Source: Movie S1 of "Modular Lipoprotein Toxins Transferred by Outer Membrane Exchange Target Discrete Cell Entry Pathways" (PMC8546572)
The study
Myxococcus xanthus cells that touch can swap outer membrane proteins and lipids (outer membrane exchange). The cargo includes SitA lipoprotein toxins; cells carrying the matching SitI immunity protein are protected. The authors look for target-cell genes that affect sensitivity to six SitA families.

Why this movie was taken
To watch directly, at the level of cells, a mixture like those used in the paper's competition tests. Target cells carry GFP (green; strain DW2615). Inhibitor cells are unlabeled (grey; strain DW2438) and express the sitBAI3 locus from M. xanthus (toxin SitA3, accessory protein SitB, immunity protein SitI3). They were mixed 3 target to 1 inhibitor on a nutrient agarose pad with IPTG at 33°C, and incubated 30 min before imaging. Single panel, GFP over a grey transmitted-light image, 60x objective. Images were taken every 30 s for about 12 h; the file repeats frames, so the spacing of distinct frames is unsure. The scale bar label is not readable here; a related still figure gives 50 µm.

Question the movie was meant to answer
What happens to the labeled target cells and the unlabeled inhibitor cells, in number, shape and fluorescence, while they share a pad?

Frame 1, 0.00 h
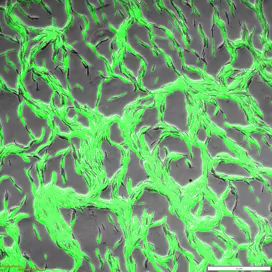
Two kin populations of *Myxococcus xanthus* are packed side by side in shared swarm streams, so target and inhibitor cells already have the lengthwise contact that outer membrane exchange needs. The GFP-labelled targets form most of a branching network of aligned rods, while unlabelled inhibitors lie as thin dark rods threaded through the streams and along their edges, with bare agar between. This fits the 3:1 mix, though bright, thick streams may hide some inhibitors.

From other work, cells bearing compatible TraA receptors adhere and, with TraB, briefly fuse their outer membranes, sharing proteins and lipids. Among true kin this probably helps pool and repair envelope components. The inhibitors can also pass on SitA3, a lipoprotein toxin. Their own SitI3 protects them, but it is not transferred, so targets lacking it should be poisoned. SitA can also be passed onward between targets, which could spread damage beyond the first contacts.

So far, the targets look healthy: resolvable cells are slender rods with strong GFP, and I see no clear rounding or widespread signal loss despite 30 minutes of prior contact. Transfer may have begun, but the toxin itself is unlabelled. Falling target GFP, altered cell shape or a growing share of inhibitors would be the signs of poisoning to look for.

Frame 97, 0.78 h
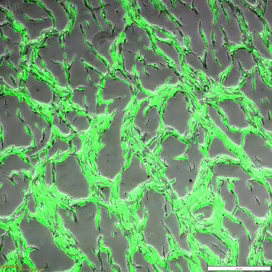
Both strains are motile and keep remodelling their shared network, so cells repeatedly gain new flank-to-flank neighbours, which should spread outer membrane exchange through the streams. Lone targets cross open agar without inhibitors: until about 0.55 h, only about one in twenty isolated target bodies is still in place 1.5 min later. Side branches detach and rejoin, loops close, and at about 0.7 h a bridge between two central streams parts. Gliding and pilus-driven movement probably do most of this; growth is too slow to rearrange streams within minutes.

The first change comes after about 0.55 h. The GFP-positive area, steady at half the field, falls to 43% by 0.78 h, and about a fifth of isolated target bodies now stay put. The streams turn uneven, with dark gaps between cells and small dark or refractile spots, most obvious in the upper network. This could be the first target damage. Cell edges sharpen over the same minutes, so a focus shift may trim GFP glare and expose inhibitors it had masked; I therefore treat killing as suspected. Most targets remain bright rods.

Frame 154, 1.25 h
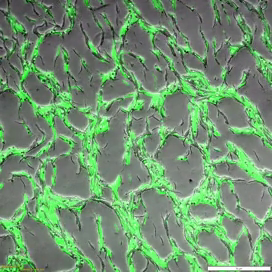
Targets are stopping while inhibitors keep moving, which makes poisoning more likely than it was at 0.78 h. Two-fifths or more of isolated target bodies now stay in place over 1.5 min, against about a quarter of unlabelled ones; before 0.55 h almost none did. In other work the toxic end of SitA3 is a tRNase (PMC5562445), so poisoned targets probably lose protein synthesis, and movement could fail long before GFP disappears.

The GFP-positive area also drops quickly, from 43% to 30% of the field: broad streams thin and split into clumps, and the thick stream on the right loses its link to the network. Unlabelled rods form dark strands where targets dominated. *M. xanthus* doubles in several hours, so growth could not produce this; compaction, inhibitors moving out, some lysis and less glare as cells sharpen could all contribute.

Small round dark bodies multiply inside the target clumps. They may be targets rounding up, the shape reported for SitA3-poisoned cells (PMC5562445), although I cannot follow single cells from rod to sphere. Many targets still look like intact bright rods, so damage is partial and uneven.

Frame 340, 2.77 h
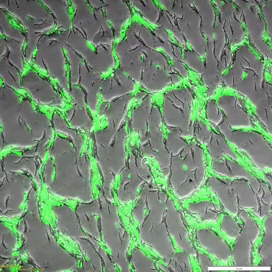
The two strains are sorting apart because most targets have stopped and inhibitors have not. Two-thirds of isolated target bodies now stay within about 1 µm over 1.5 min, against about a fifth of unlabelled ones. Targets hold compact clumps while unlabelled rods take over the links and open agar. The thick central streams shorten into separate blocks with frayed, dark-rod ends, and the junction in the upper right splits, but the larger target masses stay roughly where they were.

Stopped targets can still be pushed. At about 1.4 h an unlabelled rod presses against a small isolated target group and a compact target body moves off by several micrometres, then stays put beside open agar. At about 2.7 h moving rods sweep another stuck body away within minutes.

Isolated target bodies look more compact than at the start, as expected if some are rounding, though they are near the limit of resolution and the round dark bodies are less distinct in many clumps. GFP area falls more slowly, from 30% to 23% of the field. The remaining targets stay bright, and I see no clear lysis.

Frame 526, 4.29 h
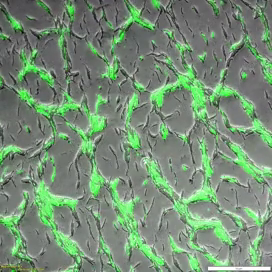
The target population is now a set of nearly fixed islands while the unlabelled rods keep moving around and between them. The largest target clumps keep their places throughout, and over 1.5 min nearly two-thirds of isolated target bodies stay put, against about one in eight unlabelled ones. Thin links turn over much faster: the upper-left diagonal stream separates from the stream below it by about 3.8 h, and unlabelled rods form or dissolve connections within a quarter hour.

Targets moved freely on their own in the first half hour, so an inherent inability to move explains this poorly; acquired damage, as from SitA3, fits better, with tight packing helping in the large clumps. Some small target groups still shift and rejoin streams, so the arrest is incomplete or they are being carried.

Target loss is at its slowest: GFP area falls only from about 23% to 20% of the field, and clump brightness holds steady, which argues against progressive bleaching. Arrested cells may keep stable GFP without being healthy. More unlabelled rods dot the open agar, through dispersal plus probably some division. I see no clear lysis.

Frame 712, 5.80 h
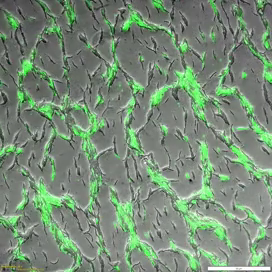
Unlabelled rods are now working into the target islands as well as occupying the links between them, which multiplies the flank-to-flank contacts through which outer membrane exchange could deliver SitA3. In the left-centre stream, a compact target block shrinks and opens into strands interleaved with dark rods, and by 5.80 h an almost target-free stretch interrupts the stream below it. The side arm of the lower-left island stays solid until about 5.5 h, then is split by dark rods within a quarter hour. That speed points to motile cells pushing in or carrying targets away, rather than growth or gradual death.

Pushing is visible directly in one place. A small compact target body, stuck since about 1.5 h, shifts about 7 µm between 5.66 and 5.73 h as an unlabelled rod passes against it, then stops again. So arrested targets can be moved passively, and even nearly fixed islands can be opened. An isolated curved target group nearby keeps its place and shape throughout. GFP area falls from 20% to 17% of the field; interleaved targets remain bright rods, with no clear lysis.

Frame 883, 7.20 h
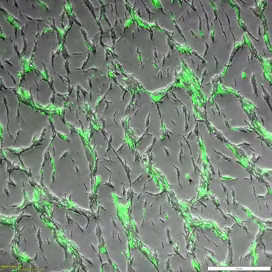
Target loss now speeds up. After hours of slow decline, GFP area falls from 17% to 10% of the field, halving in about 2 h, and the remaining clumps also dim a little. Unlabelled rods spread through most of the larger islands. The lower-left island, dense at 5.80 h, is by 7.20 h a loose mesh of GFP-positive patches and dark rods. Its side arm draws together again by about 6.0 h, so the split was partly reversible, but it is thinner than before and loses further GFP, most quickly between about 6.5 and 6.9 h. Healthy targets should have had time to divide, so shrinking area suggests death or stopped growth, although displacement and restacking contribute.

The delay is what one might expect if tRNase damage stops movement and growth first and cells fall apart only later; that order is my inference. The isolated curved target group stays in place even when a stream of unlabelled rods reaches it near 6.7 h, so lack of neighbours does not explain its stillness. A few tiny GFP-positive specks lie beside streams, possibly rounded targets or lysis remnants, but I see no cell burst.

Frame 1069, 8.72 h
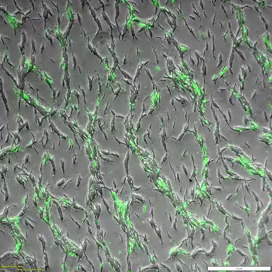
Targets are lost fastest now, while unlabelled rods become more numerous and form thicker bundles. GFP area more than halves, from 10% to 4.5% of the field. The broad right-hand target stream thins and breaks up, leaving narrow mixed strands and fragments. The big island beside it shrinks steadily, losing about half its GFP area by 8.5 h, then frays into strands interleaved with dark rods. The left-centre stream, already mixed at 7.20 h, is almost entirely unlabelled by 8.72 h. Targets shrink in many places without comparable new clumps appearing, so net loss is more likely than rearrangement.

One small target body gives the nearest view of a death. It had barely moved on its own for hours; rods touch it repeatedly, and between 7.40 and 7.42 h nearly all its GFP vanishes, leaving a faint dark remnant in the same place for minutes. Sudden lysis fits best, although a passing rod could have carried part of it off between frames.

This fits SitA3 killing targets while SitI3-protected inhibitors divide. Dark rods could also include targets that have lost GFP. The lower-central island keeps a bright core, arguing against uniform bleaching and showing uneven loss.

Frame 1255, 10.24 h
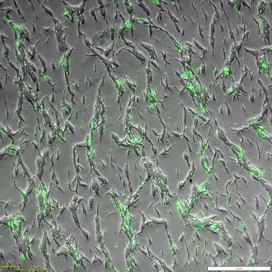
The unlabelled rods now form the moving framework, while targets survive mainly as small passengers or anchored remnants within it. A stream of rods joins the upper-right target island to the one below it by 9.22 h, breaks by 9.48 h, reconnects by 9.98 h and parts again by 10.24 h. Those speeds require movement, whereas the two islands stay roughly in place, so traffic keeps bringing inhibitors to targets that travel little.

Target loss continues at a similar proportional rate, from 4.5% to 2.5% of the field, and is uneven. The central diagonal stream loses most of its GFP-positive stretches and comes apart, and the upper-right island breaks into patches, yet the lower-central island keeps a bright core. SitA3 poisoning with continued inhibitor growth probably explains this, although displacement contributes.

A round, refractile body stands out in the central stream as cells thin around it. The same ring-like outline has been at that spot since the first hour, before targets were lost, so it is more likely fixed debris than a dying target. Scattered GFP-positive specks may be target remnants; their origin is not visible.

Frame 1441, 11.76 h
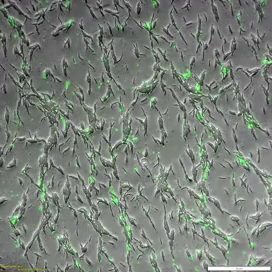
The inhibitors now dominate a mix that began with three targets to each inhibitor, while the remaining GFP-positive targets, 1.6% of the field by 11.76 h, are mostly short patches and specks inside bundles of unlabelled rods. The visible spread of unlabelled rods has levelled off since about 10 h, though stacking into thicker bundles could hide further growth. The bundles regroup every quarter hour. They even remodel the lower island, drawing it into a diagonal band, then a loose mesh, then a band again, with its GFP broken into smaller patches by 11.76 h. "Anchored remnant" was therefore too strong for this island. A thin target strand above it and a group on the right-hand diagonal stay near their places as rods join and leave, so targets still differ in how readily they are displaced.

The reversal over twelve hours best fits SitA3 poisoning plus growth of SitI3-protected inhibitors, but transfer and division are not directly visible, lysis is suggested only by one abrupt GFP loss, and some unlabelled rods could be targets without GFP. The round refractile body stays fixed while its stream moves away, as debris stuck to the agar would.

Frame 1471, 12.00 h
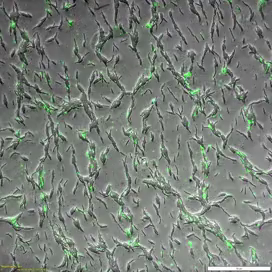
The surviving targets mostly act as slow remnants around which motile unlabelled rods regroup. In the left stream, rods pull away from a target strand, which by 11.92 h is left as short separate GFP-positive clumps that remain nearly in place at 12.00 h. Targets on the upper-right diagonal also hold position while their rod connections change. By contrast, a patch in the lower-central stream shifts and loosens within minutes; as isolated bodies were pushed by rods earlier, it may be displaced rather than moving itself.

Total target area barely changes in this quarter hour, as expected if poisoning and growth act over hours while motility acts over minutes. Persistent GFP shows that some cells or remnants retain the protein, not that they are viable. Weak motility fits SitA3 damage; a fixed strain difference fits poorly because targets moved like inhibitors at the start, but there is no SitI3-protected target control. The inhibitors' takeover is clear; how most individual targets were lost is not.

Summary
*M. xanthus* cells lying flank to flank can fuse outer membranes and share lipoproteins, including SitA toxins; SitI immunity stays with its producer. At 0 h, GFP-labelled targets formed most of a network of aligned streams, with unlabelled inhibitors threaded through it, and both strains moved freely. Between about 0.55 and 1.5 h targets stopped: isolated target bodies staying put over 1.5 min rose from one in twenty to more than half, then two-thirds, while most unlabelled rods kept moving. GFP area fell from half the field to 28% in the same period, partly through compaction and reduced glare. A slow phase followed, with nearly fixed target islands (23% at 2.77 h, 20% at 4.29 h). From about 5.8 h rods spread through the islands and loss sped up, to 10% at 7.20 h, 4.5% at 8.72 h and about 1.5% at 12.00 h, while unlabelled rods multiplied in view and formed thicker bundles. So targets lost movement within about an hour but most of their area only hours later. SitA3, a tRNase that causes rounding and lysis in other work (PMC5562445), plus growth of SitI3-protected inhibitors best explains this; transfer and division were not resolved.

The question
The movie answers this partly. Population change is clear: GFP-positive area falls about thirtyfold, while unlabelled rods increase in visible abundance. Actual cell counts are uncertain because cells stack, GFP glare hides inhibitors early, and GFP-negative targets would look like inhibitors. Fluorescence is lost patchily; clump brightness is steady from about 1.5 to 4.9 h, which argues against progressive bleaching. Shape is answered poorly: unlabelled cells remain rods and isolated target bodies become more compact, but none was followed from rod to sphere. One stuck target body lost nearly all its GFP in place within 1.5 min at about 7.4 h, the best candidate for lysis. Without a SitI3-protected target control, the movie cannot assign the loss to SitA3.

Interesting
1. Some former target islands become mottled, refractile and GFP-poor (central and lower-central streams, 10.24–12.00 h). These could hold dead targets that leaked GFP, or stacked inhibitors. Low confidence. Test with a permeability dye and a second constitutive label in each strain.

2. Targets stop moving hours before most GFP is lost, and stopped targets are then pushed by passing inhibitors (about 1.4, 2.7 and 5.7 h). Arrest may be an early effect of poisoning and could prolong contact with inhibitors. The arrest is clear, its cause is not. Track single cells against SitI3-protected targets and a toxin-deficient inhibitor.

3. Isolated unlabelled rods keep a shared orientation, with a mean axis that stays within a few degrees from 2.8 to 12 h despite the population reversal. The agar may guide them, since *M. xanthus* aligns with stressed gel (elasticotaxis), or they may follow older trails. Alignment: good confidence; mechanism: a guess. Test on pads compressed in different directions and by tracking cells on fresh agar.

